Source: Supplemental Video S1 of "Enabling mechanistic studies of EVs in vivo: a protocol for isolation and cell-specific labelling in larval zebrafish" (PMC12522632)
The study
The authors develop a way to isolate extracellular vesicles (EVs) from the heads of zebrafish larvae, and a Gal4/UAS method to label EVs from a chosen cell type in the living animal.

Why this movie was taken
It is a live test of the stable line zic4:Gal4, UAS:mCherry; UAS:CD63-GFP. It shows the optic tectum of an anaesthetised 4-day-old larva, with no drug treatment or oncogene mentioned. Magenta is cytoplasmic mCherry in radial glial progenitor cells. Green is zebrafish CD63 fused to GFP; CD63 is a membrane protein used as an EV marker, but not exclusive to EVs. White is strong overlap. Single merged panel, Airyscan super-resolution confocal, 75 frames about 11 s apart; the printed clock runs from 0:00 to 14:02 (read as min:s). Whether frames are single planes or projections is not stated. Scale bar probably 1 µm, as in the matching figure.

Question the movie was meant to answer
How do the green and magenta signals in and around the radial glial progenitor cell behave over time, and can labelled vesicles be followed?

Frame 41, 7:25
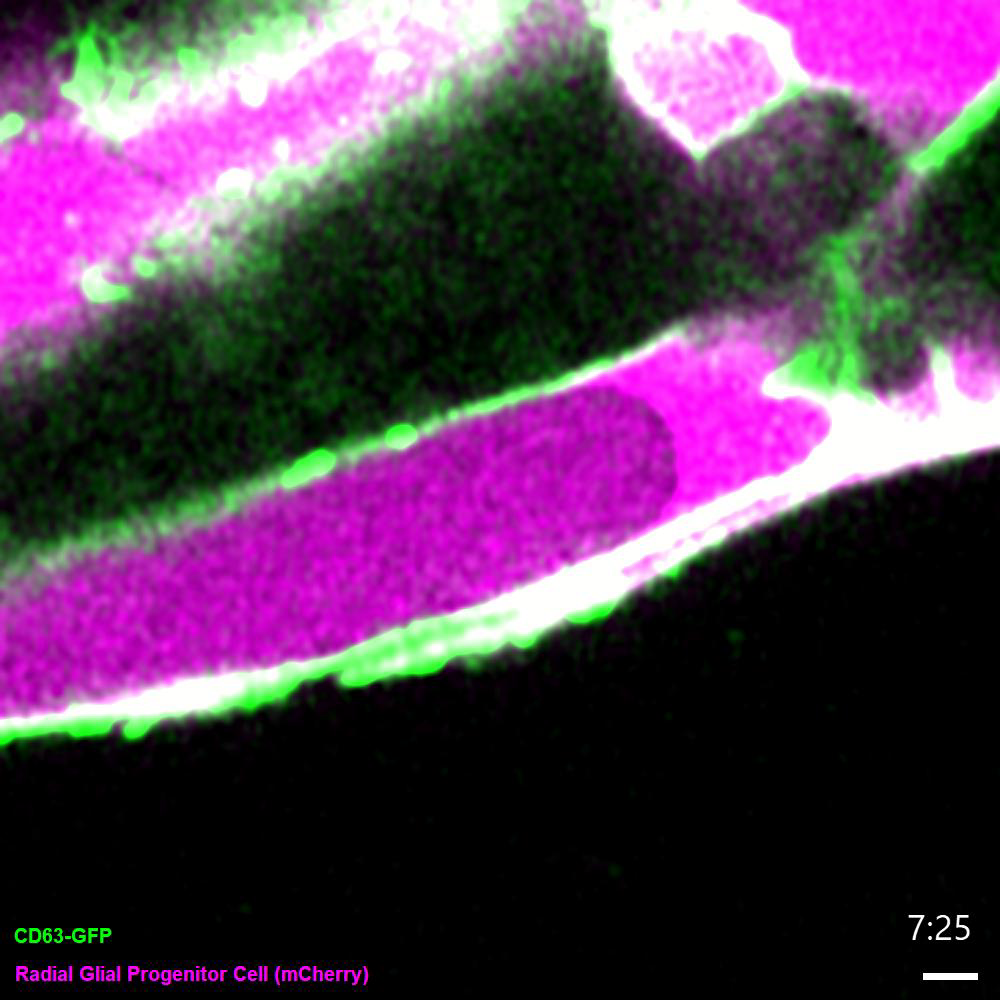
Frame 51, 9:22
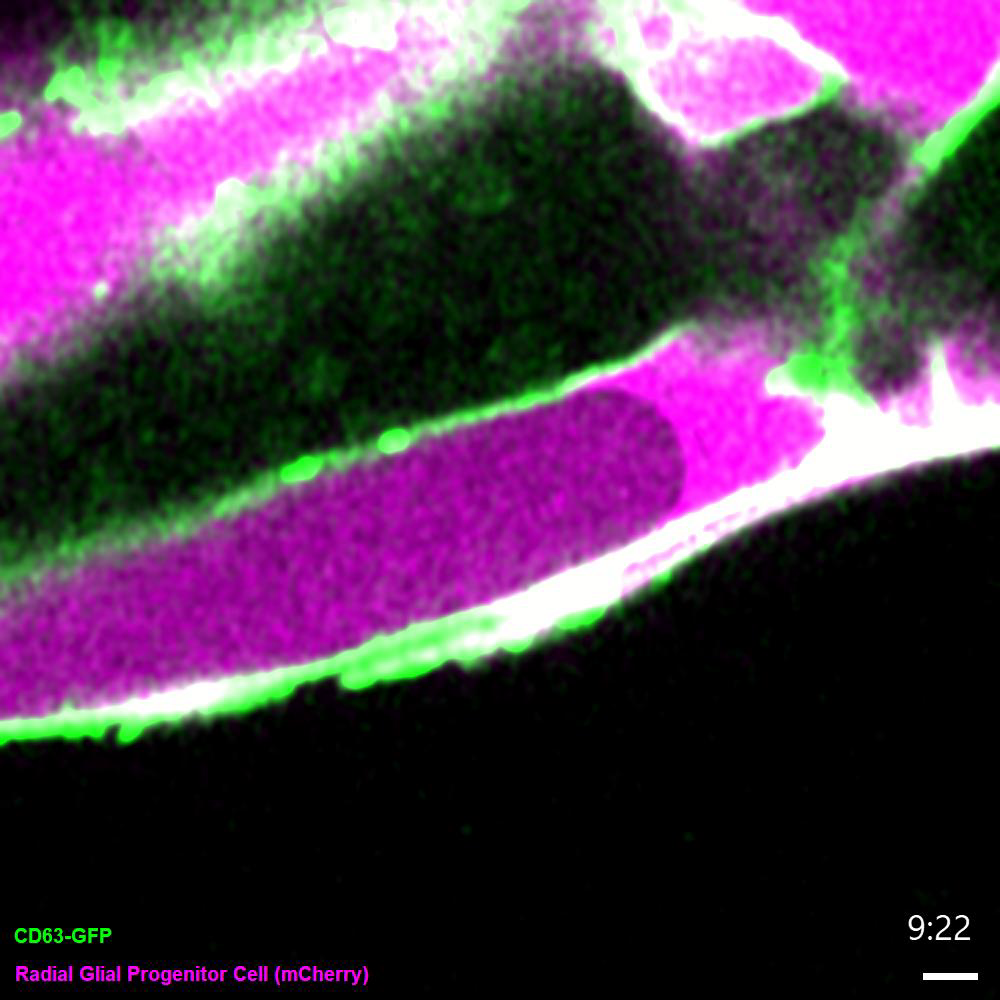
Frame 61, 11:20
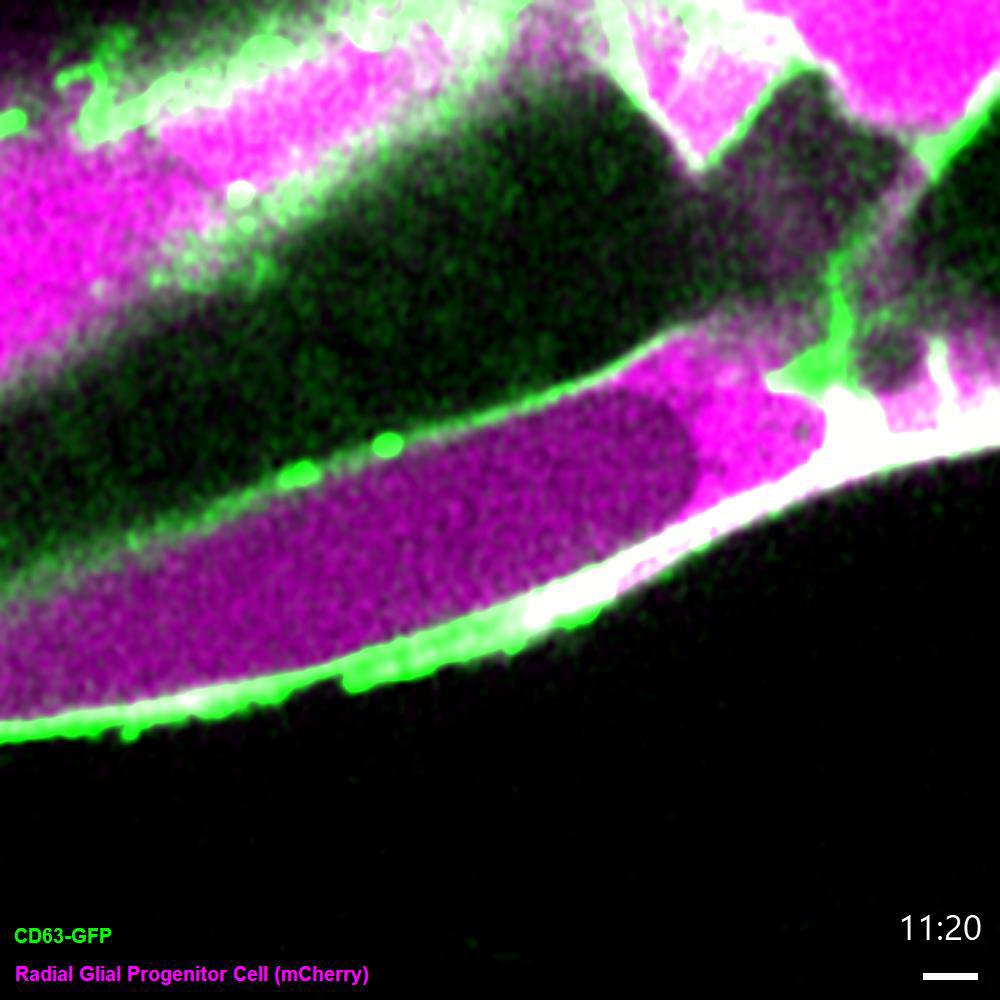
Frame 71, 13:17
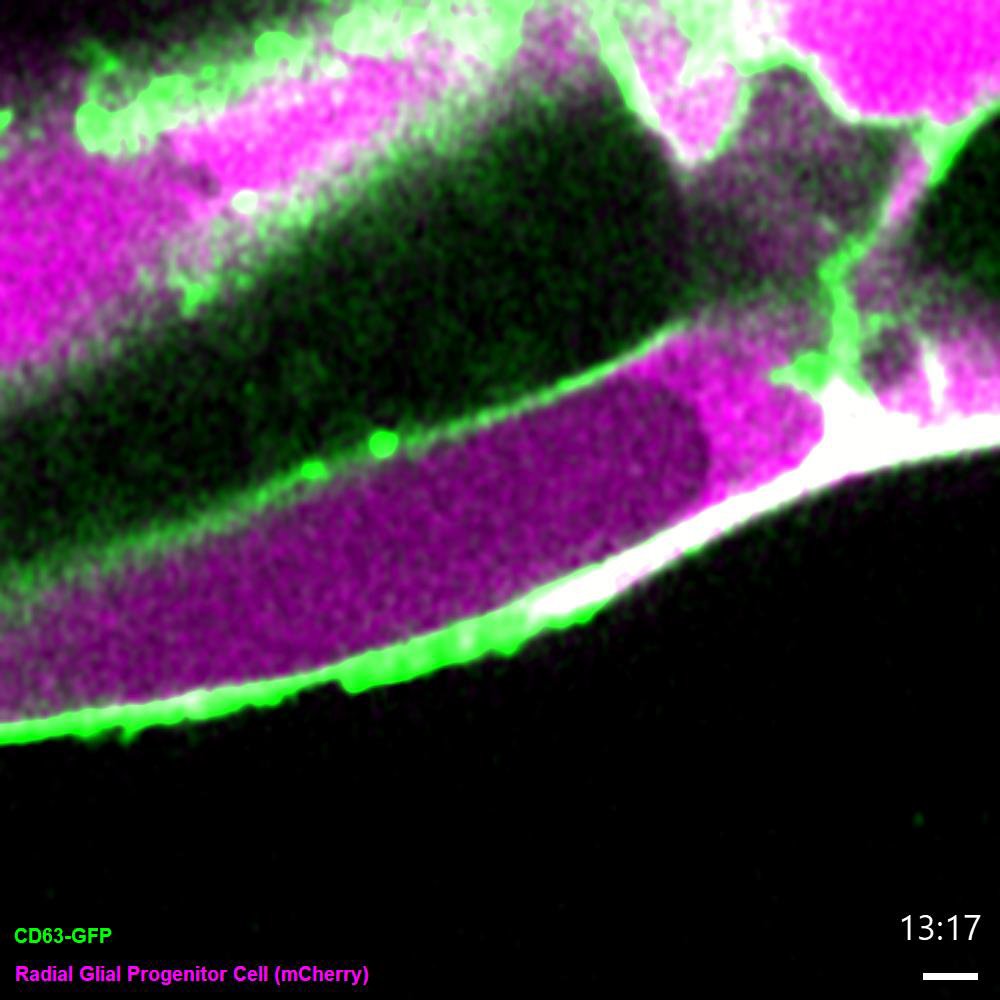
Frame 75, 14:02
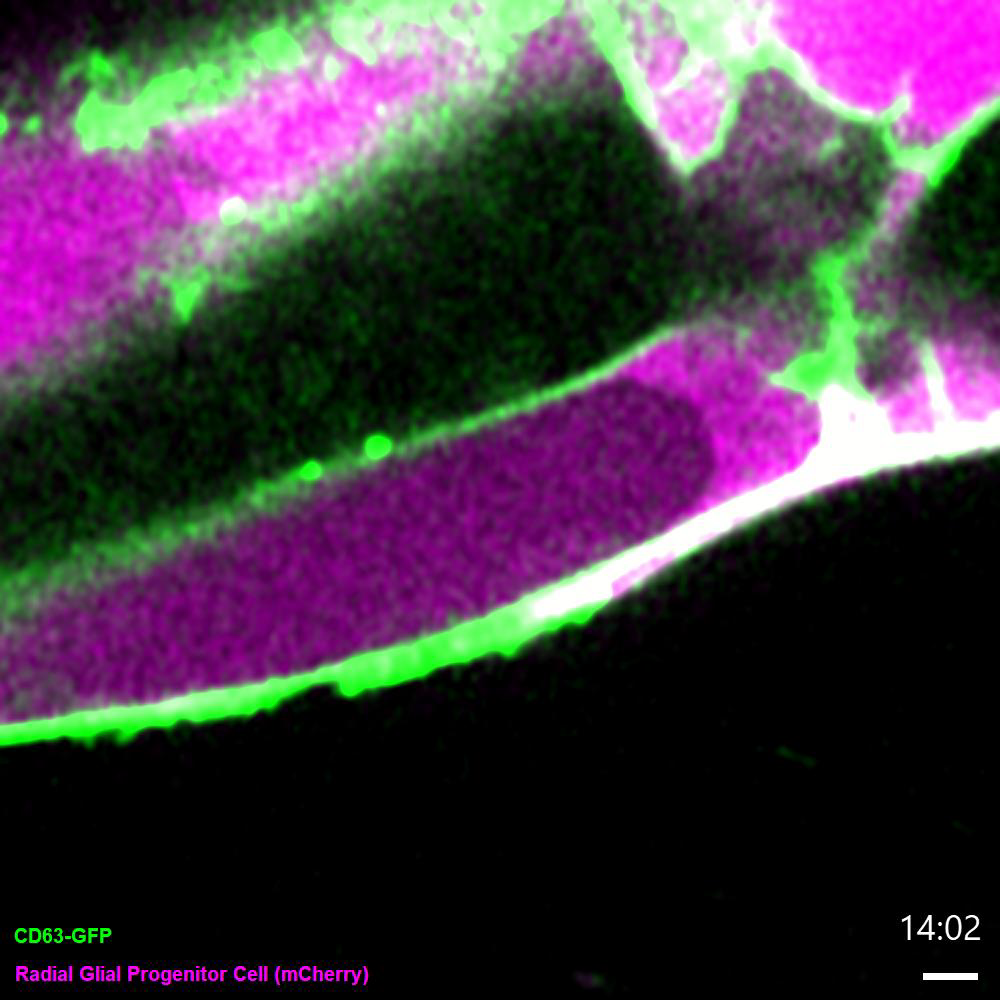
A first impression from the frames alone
Two anchored CD63 bodies change from elongated to round and draw together, one after a brief inward prong. Frames: the longer body puts out a short prong toward the nucleus at 6:03, carries a tail at 7:25-8:36, then shortens to a round spot. The other rounds up and shifts along the margin, and their centres end about 0.5 µm closer than at 7:25. Neither detaches. The unequal motions do not fit simple sideways drift. Inference: endosomes or tubular endosomal membrane squeezed between nucleus and plasma membrane, relaxing after losing membrane or being pulled together. Surface folds turning edge-on in a drifting section could look the same.

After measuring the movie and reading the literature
Two bright membrane bodies end closer beside a nucleus
In one brain progenitor cell of a living zebrafish larva, two bright CD63-labelled bodies beside the probable nucleus end almost half a micrometre closer and one shrinks to a small spot, but the imaged view of the cell was also changing, so the movie cannot show whether the bodies themselves moved together or changed shape.

Everything here rests on one pair of bodies in one cell of one movie. The tests that would decide the cause (z-stack, compartment and membrane markers, unsaturated CD63) cannot be run on this file. The one that could be run, whether the imaged section changes pace when the bodies do, went against my own first explanation.

The progenitor carries two CD63-rich bodies in the thin rim beside its probable nucleus. The first reader saw both turn round and draw together, one after a brief inward prong. The approach is real: centres 1.77 µm apart at frame 41 and 1.29 µm at frame 75, at every threshold used, mostly after frame 62. One of the two bodies, the left, shortens clearly, from 0.77 to 0.52 µm after correction for fading green; the right hardly changes. The prong is real signal at 5.7 SD, but lasts one frame, and the right body shows a similar bulge at frame 56. With a high cut only these two events remain; with looser ones there are up to eight along the margin. A passing vesicle would look the same. The tail comes and goes.

Until about frame 61 both bodies slide the same way. Then the left reverses and the right continues. Their jitter is not shared, so a mutual pull has no support.

The view of the cell is changing. A nuclear front appears and advances 0.7 µm, the margin shifts inward, and landmarks move by different amounts, some as far as the bodies do. Frame by frame, separation falls as the nuclear front advances (rho -0.48). Bodies cut obliquely by such a section could seem to shorten and approach. Yet at frame 62, when the approach quickens, the front keeps its pace and the margin slows, and landmarks near the cell tip hardly move. Nuclear mCherry loss is no proof of drift, because red also falls in dark tissue. I therefore keep changing view plus ordinary sliding as the leading account at about 45%, with true remodelling of the left body close behind at 35%.

The source shows the bodies, unmarked, in Fig. 9 at 12:19 and says CD63-GFP labels internal compartments and plasma membrane; Figs 7 and 8 and the supplement do not treat them. Late endosomes with dynamic tubules are known from HeLa cells. What would be new is one example in a living zebrafish progenitor, and only if a 3D stack confirms it. Endosomal identity and mechanism are untested.

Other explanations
1. True remodelling and movement of the left body: its tubular end is lost or withdrawn and it moves along the margin (about 35%). For: shrinkage survives bleach scaling while the right body does not shrink; the change at frame 62 has no matching change in section markers; tails and spots recur. Against: no fission product followed; 3D view lacking; about a quarter to three quarters of central pixels in both bodies are saturated. After frame 62 it moves at +0.123 µm/min, like the nuclear front's 0.127, so it may ride with the nucleus or the section.
2. Attraction or tether between the bodies (about 3%). For: approach after frame 62. Against: earlier same-direction sliding; jitter uncorrelated (rho 0.06 along, 0.23 normal, both p>0.1); no distinct bridge seen.
3. Plasma-membrane folds or a neighbour's process turning edge-on (about 14%). For: CD63-GFP also labels plasma membrane; protrusions on other cells. Against: compact bodies lasting over 40 frames. Needs a membrane marker.
4. Bleaching or saturation alone (about 3%). For: background green falls about 20% over frames 41-75, enough to explain the right body's apparent shrinkage. Against: left shrinkage and separation change survive scaling.
5. Prong and tail spots as separate small vesicles passing by rather than membrane of the body: about as likely as a prong; not resolvable at one frame. A whole-frame twitch is unlikely: the neighbouring body and margin are not kinked.

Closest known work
Nearest: PMC3130770 (opened): highly dynamic, microtubule-dependent tubulo-cisternal elements of late endosomes in HeLa cells. Same: late endosomes with changing tubular parts. Differs: cultured cells, SNX16 marker with CD63 only sometimes at discrete sites, 30 s movies. LEFT AS NEW: at most one example of a CD63-GFP body losing its elongated end in a zebrafish radial glial progenitor in vivo, if the view change is excluded.
PMC12522632 (source, opened): same cell and bodies; labels compartments, not their behaviour.
PMC10203878 (opened): late endosomes/lysosomes project dynamic tubules (NPC1/StARD9) in COS-7 cells.
PMC12663461 (opened): Notch-ligand (Dld) endosomes tracked in dividing zebrafish radial glia progenitors; different marker, age and question.
PMC8289845 (opened): CD63 resides in late endosomes in HeLa cells; supports identity only.
PMC7190671 (opened): CD63 reporters for MVB trafficking; no matching shape change in the passages read.
Verweij et al. 2019 (zebrafish CD63-pHluorin): known only through the source; not found by search, not opened.

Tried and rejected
First segmentation band misplaced, returned nothing; corrected. First landmark script failed on a library argument; replaced by template tracking, where tracks with mean correlation below 0.9 were discarded. Contours before about frame 35 rejected: saturated margin merges with the bodies. Shared jitter as cause: not supported. Nuclear mCherry fall as proof of focus drift: withdrawn, red also falls in dark tissue. A step in section markers at frame 62: looked for, not found. My first wording that the prong is just one of six equal events: narrowed, since the number runs from 0 to 8 with settings. Searches found no match in titles and abstracts.

